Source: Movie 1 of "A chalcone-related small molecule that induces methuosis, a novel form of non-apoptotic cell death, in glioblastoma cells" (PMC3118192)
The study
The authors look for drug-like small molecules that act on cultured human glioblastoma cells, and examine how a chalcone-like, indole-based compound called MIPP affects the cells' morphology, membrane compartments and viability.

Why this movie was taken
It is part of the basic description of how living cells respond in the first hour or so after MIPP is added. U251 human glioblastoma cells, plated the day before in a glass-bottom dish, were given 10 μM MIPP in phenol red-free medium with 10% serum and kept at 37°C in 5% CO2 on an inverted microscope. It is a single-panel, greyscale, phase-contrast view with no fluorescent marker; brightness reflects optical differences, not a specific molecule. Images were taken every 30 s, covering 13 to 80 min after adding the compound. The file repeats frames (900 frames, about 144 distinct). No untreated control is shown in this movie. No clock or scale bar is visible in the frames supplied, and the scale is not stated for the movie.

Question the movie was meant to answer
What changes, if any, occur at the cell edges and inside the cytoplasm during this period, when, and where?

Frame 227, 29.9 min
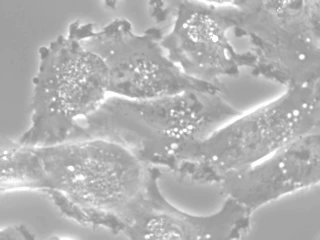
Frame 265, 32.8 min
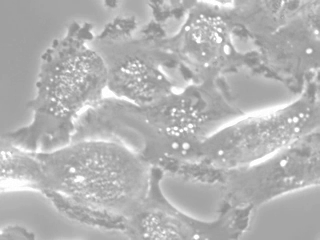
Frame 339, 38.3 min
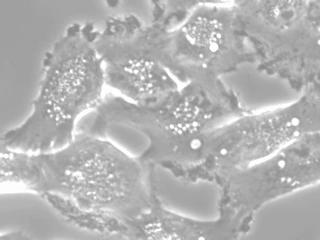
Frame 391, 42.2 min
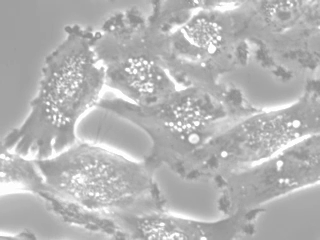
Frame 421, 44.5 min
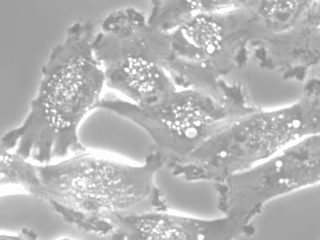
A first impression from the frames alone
The largest perinuclear vesicles are in cells with little ruffled free margin, while the strongest rufflers hold smaller ones. Seen: from about 26 min to the end, the two central cells, mostly enclosed by neighbours, hold relatively few, large, separate round vesicles. The border cell, which ruffles along a long free edge throughout, and the large cell, after it resumes ruffling, hold many smaller ones. Established: macropinosome supply depends on ruffle closure. Inference: if local ruffle uptake set vesicle size, the ranking should run the other way. Vesicle size may therefore be set by homotypic fusion, failed membrane recycling or swelling of existing endosomes, with ruffling only adding small input. Cell thickness and focus could bias the comparison, and only a few cells are visible.

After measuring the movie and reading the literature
Large-vesicle cells do ruffle; sizes differ only slightly
Two drug-treated cells said to hold the largest vesicles despite little edge ruffling do have ruffled edges, and one of their biggest vesicles was followed inward from behind a ruffle, though the origin of most vesicles could not be traced.

Not testable here: vesicle origin by tracer or membrane marker, volume by z-stack, dependence on ruffle closure. One test that could be run came out against a general ruffle origin: of 18 prominent cluster vesicles traced backward from frame 421, six in each of three cells, none led to an edge. Swaps and lost signals make this weak; it also missed C2's largest vesicle. So my claim is narrow.

The claim under test is that cells with the largest perinuclear vesicles have little ruffled edge, while the strongest rufflers hold smaller ones.

The size half is partly there. The two central cells exceed the border cell at 2 of 3 sampled times, about 4 against 3.3 px at the end. Against the large cell, the upper central cell (C1) is larger at 1 of 3 times and the lower (C2) at none. The top cell's late median is as high, from four vesicles. A threshold-free index is nearly flat. Sizes are near the calibration limit.

The ruffle half is wrong for C1 after 30 min and partly right before. C1 spreads a thin lamella to the upper free edge and ruffles there. With a measure that also sees the large cell's ruffle, the border cell has 2-3.5 times C1's ruffle area before about 30 min, then C1 is similar or higher, with the last interval dependent on threshold; frame-to-frame activity favours the border cell late. C2 borders a gap ruffle and a right-end tuft, but part of both may belong to neighbours, and its total does not clearly exceed the border cell's. The large cell ruffles most at the end.

Two inbound vesicles were followed, one in each central cell. C2's largest appears just behind the gap ruffle at frame 129, grows from about 3 to 9 px, with a visible merger near 317-325, and joins the cluster by 437-445. C1's moves from near the upper edge to the cluster, partly by eye. These show that edge-derived vesicles contribute to both cells, including one very large vesicle. They do not show where typical vesicles come from, nor separate fusion from swelling.

Movie 2 shows overlapping sizes; one rimmed cell is not smaller, another ruffled cell is.

The paper reports ruffle entry then coalescence, and Figure 2A is this same merger. Its supplements complicate a simple supply rule: Rac inhibition does not prevent vacuoles at 24 h, and Rab7 rings are present in the 0 min panel. A later review leaves swelling open. What remains is a between-cell size difference with no established cause.

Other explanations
1. Thickness, crowding, optics: for, sizes near resolution, granulometry nearly flat, few isolated peaks, saturation 4.5-5.8% in C1/C2 v 1.3% in border at 895; against, C2's 8-9 px vesicle is plainly large. 0.6 as a contributor. 2. Different fusion rates between cells: for, similar late ruffle area in border and C1 with different sizes; against, 2 cells and no per-cell fusion count. 0.4 as a contributor. 3. The reader's version, vesicles growing in place from existing endosomes with small ruffle input: for, 0 of 18 back-tracks reach an edge, Figure S1 shows Rab7-positive rings already in the panel labelled 0 min (overexpressing cell), and the Rac inhibitor result; against, C2's largest vesicle and one C1 vesicle came from near the edge, Lucifer yellow labels most vacuoles and filipin reduces them. 0.3 as the main source. 4. Osmotic swelling: not excluded. 0.25 as a contributor.

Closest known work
Nearest: PMC3118192 (source, opened by passages and figures): same movie, same ruffle-entry-then-fusion account and same merger; it does not compare cells. PMC4329815 (review, opened by passages): MIPP vacuoles enlarge through fusion, swelling not conclusively excluded, recycling defects contribute; no single-cell ranking. PMC8355319 (opened by passages): macrophage ruffle collisions yield macropinosomes of varied diameter; no drug, no perinuclear comparison. PMC4472846 and PMC12185762 seen only as search openings. Left as new: only the between-cell size difference, in a few cells and not established.

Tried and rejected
Dark threshold 22 found almost nothing; thresholds 10-18 missed L's ruffle; replaced by the local-dark measure, which sees both and gives 0 on blank background. First sizing contaminated by crowded peaks, replaced by isolated peaks and granulometry. Volume conservation at the merger not used: halo-affected widths. Backward track of C2's second vesicle jumped to the first. C1 forward track failed after 219, finished by eye. A second C1 vesicle brightens beside the cluster during 481-571; edge origin not established. Automatic back-tracking of 18 vesicles reached no edge.

